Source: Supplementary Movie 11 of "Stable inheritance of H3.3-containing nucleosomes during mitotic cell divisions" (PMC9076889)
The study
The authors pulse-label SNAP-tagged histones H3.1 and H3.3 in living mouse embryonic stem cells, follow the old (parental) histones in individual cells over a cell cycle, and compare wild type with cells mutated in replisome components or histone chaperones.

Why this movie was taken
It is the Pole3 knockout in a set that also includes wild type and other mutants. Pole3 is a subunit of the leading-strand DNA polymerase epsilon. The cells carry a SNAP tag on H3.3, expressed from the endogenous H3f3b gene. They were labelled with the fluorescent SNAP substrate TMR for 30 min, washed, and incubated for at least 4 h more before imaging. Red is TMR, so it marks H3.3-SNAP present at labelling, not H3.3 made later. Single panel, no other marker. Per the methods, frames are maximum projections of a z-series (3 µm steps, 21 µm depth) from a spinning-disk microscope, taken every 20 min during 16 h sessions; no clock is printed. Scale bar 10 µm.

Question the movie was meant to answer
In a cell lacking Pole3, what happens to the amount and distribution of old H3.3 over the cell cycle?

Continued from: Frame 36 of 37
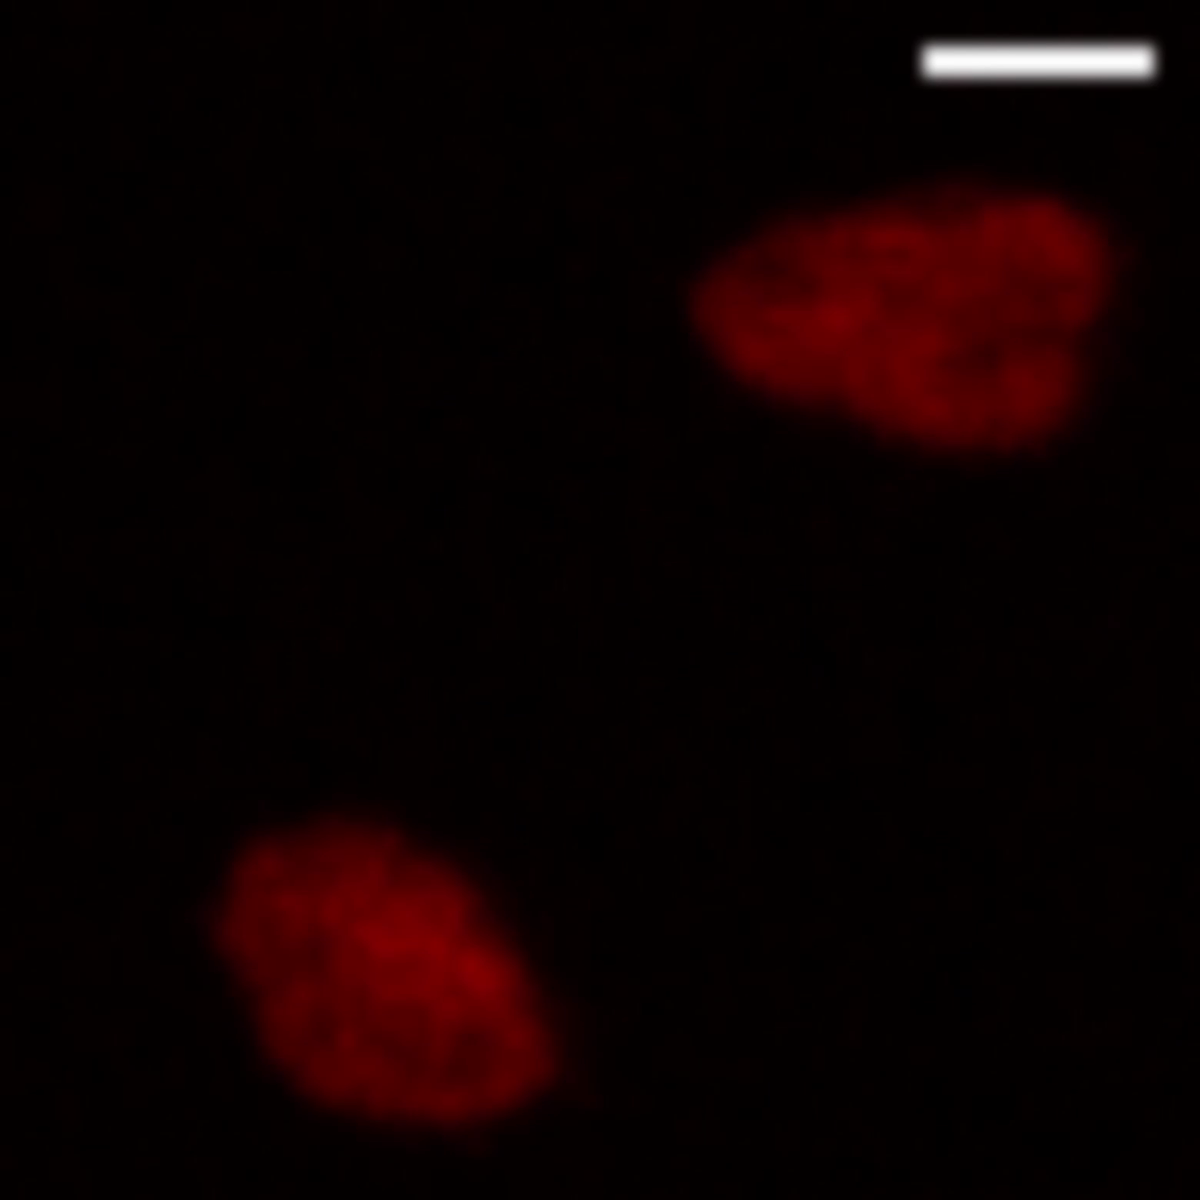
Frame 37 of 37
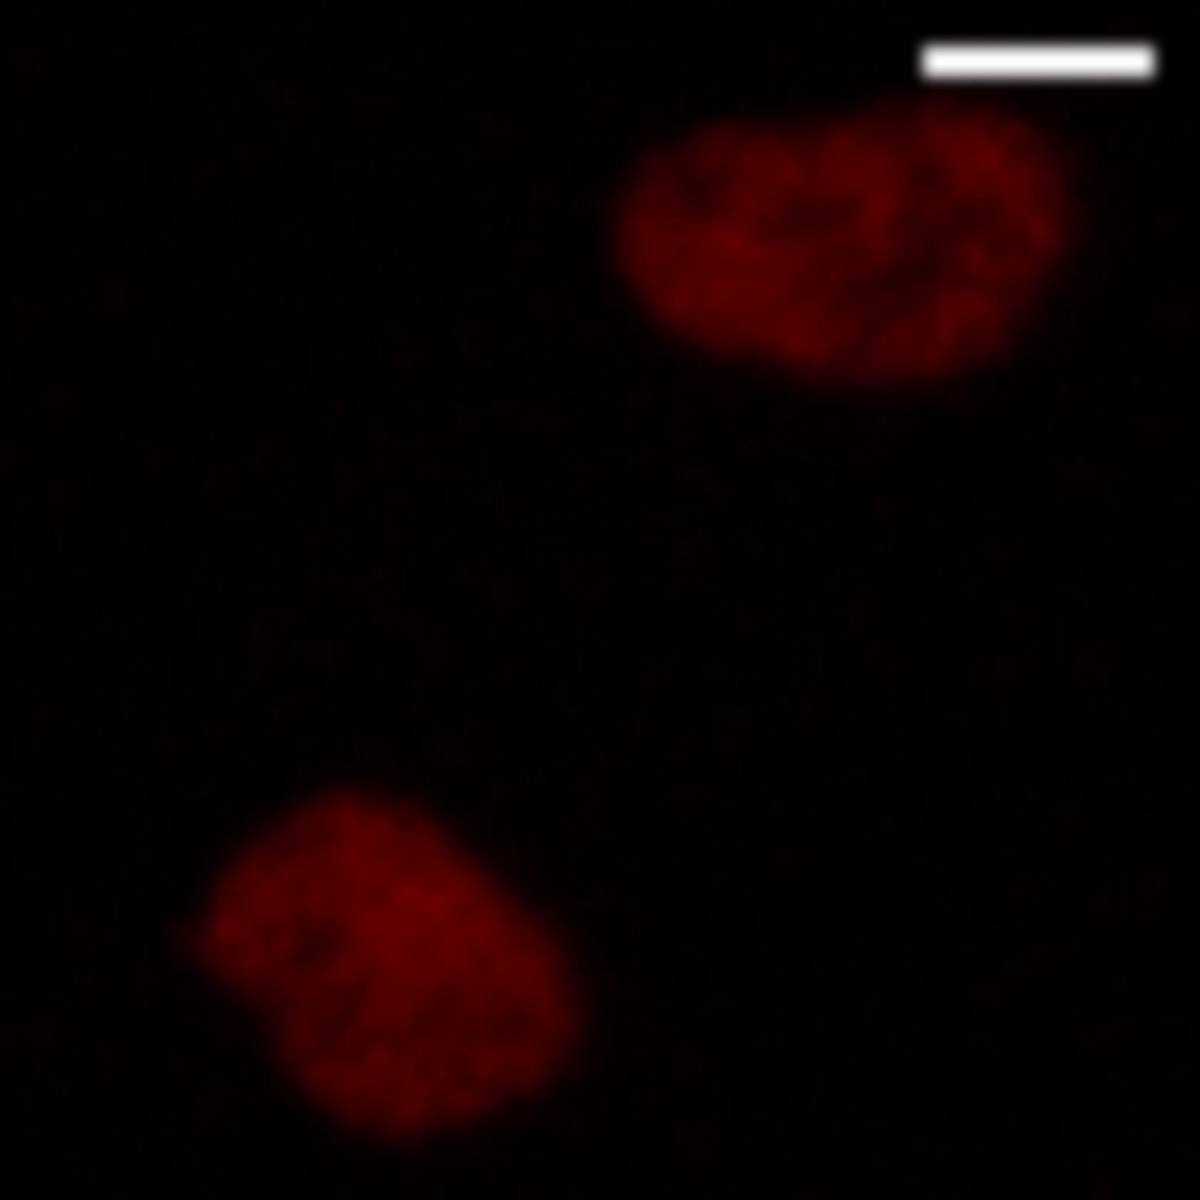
Both daughters continue rebuilding their early G1 nuclei, loosening the chromatin that carries their inherited old H3.3, but more slowly than before. Projected area grows by roughly a fifth, against more than half in the previous 20 minutes, and the label dims by about a fifth in the more open nucleus and about a seventh in the other. Spreading accounts for nearly all of this; slight loss or bleaching could add to it, and almost no label appears outside the nuclei.

Chromatin-poor areas deepen and branch in one daughter, whose cleft has filled in, while the other shows smaller patches and a shallow notch. Nucleoli probably re-form at several sites, unevenly paced or differently oriented. The more open nucleus shifts about 4 µm, but the pair stays some 37 µm apart.

In this Pole3-lacking cell, much old H3.3 persists through mitosis, and the summed label of the two daughters is now equal within about 1%. Together they hold roughly four-fifths of the signal the mother had at the start, before any allowance for bleaching. Whether that shortfall is histone loss needs wild-type comparison over many cells; strand bias would need strand-resolved assays.

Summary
Old H3.3, labelled before imaging, can be diluted, evicted or passed on, but not refilled, because H3.3 made later is dark. At forks, Pole3–Pole4 normally helps return parental H3–H4 to the leading strand (other work). This Pole3-lacking ES cell holds its pool in uncondensed interphase chromatin for more than 10 h. Its nucleus bends, turns, moves and enlarges from a narrow, indented shape (0 h) to a broad oval (8 h 40 min), roughly doubling its projected area. The label dims mostly in step with that area; summed over the nucleus, it falls slowly by about a tenth in that time. Growth through S and G2, with flattening, probably explains most of the lasting enlargement, though S phase is not marked. Chromatin coarsens at 10 h 40 min, and by 11 h chromosomes are condensed, most likely in prometaphase, concentrating the label sharply. At 11 h 20 min two daughter nuclei have separated with equal shares of old H3.3. They swell and decondense into early G1 by 12 h, fast then slower. Almost no label appears outside chromatin at any stage.

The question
The movie answers partly. Old H3.3 largely survives the cycle without Pole3: it stays nuclear through interphase (frames 1–32), stays on condensed chromosomes (frame 34) and reaches both daughters in amounts equal within a few per cent (frames 35–37). The daughters together end with about 79% of the starting signal; the decline is gradual, with no sharp step and little change across division. In the matched wild-type movie (Movie 10) the same measure ends about 10% down, in another wild-type cell (Movie 7) it does not fall, and in the Pole4 knockout (Movie 12) it falls by just under a fifth. The Pole3 cell is thus at the low end, but with one cell each, separately scaled displays, maximum projections and unmeasured bleaching, this does not establish a loss. Other work with POLE4-depleted mouse ES cells finds parental histones rerouted to the lagging strand rather than lost [PMC11837984]. This movie cannot show a leading–lagging bias, which whole-nucleus signal averages out.

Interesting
1. The nucleus bends, notches and recovers within 20–100 minutes (clearly in frames 22–27). A soft nucleus under cytoskeletal or neighbour forces would explain this. I am sure of the deformation, not its cause. Image actin, microtubules and a nuclear-envelope marker, and inhibit myosin.

2. A faint chromatin piece lies outside the main chromosome mass at 11 h, yet no micronucleus follows. The wild-type cell of Movie 10 also shows faint pieces beside its chromosome plate, so a chromosome yet to congress is the simpler reading than replication stress from Pole3 loss. Confidence is low to moderate, from one frame in each cell. Film kinetochores and spindle every 1–2 minutes in many mutant and wild-type cells, and score DNA-damage markers.

3. Old H3.3 forms no obvious bright interphase foci, here or in the wild-type cell of Movie 10, although mouse cells have large pericentromeric chromocentres and DAXX–ATRX can deposit H3.3 at repeats. Old H3.3 may not be strongly enriched there, or projection may hide it. Confidence is moderate to low. Co-label DNA or HP1 at high resolution, and compare H3.1 and newly made H3.3.

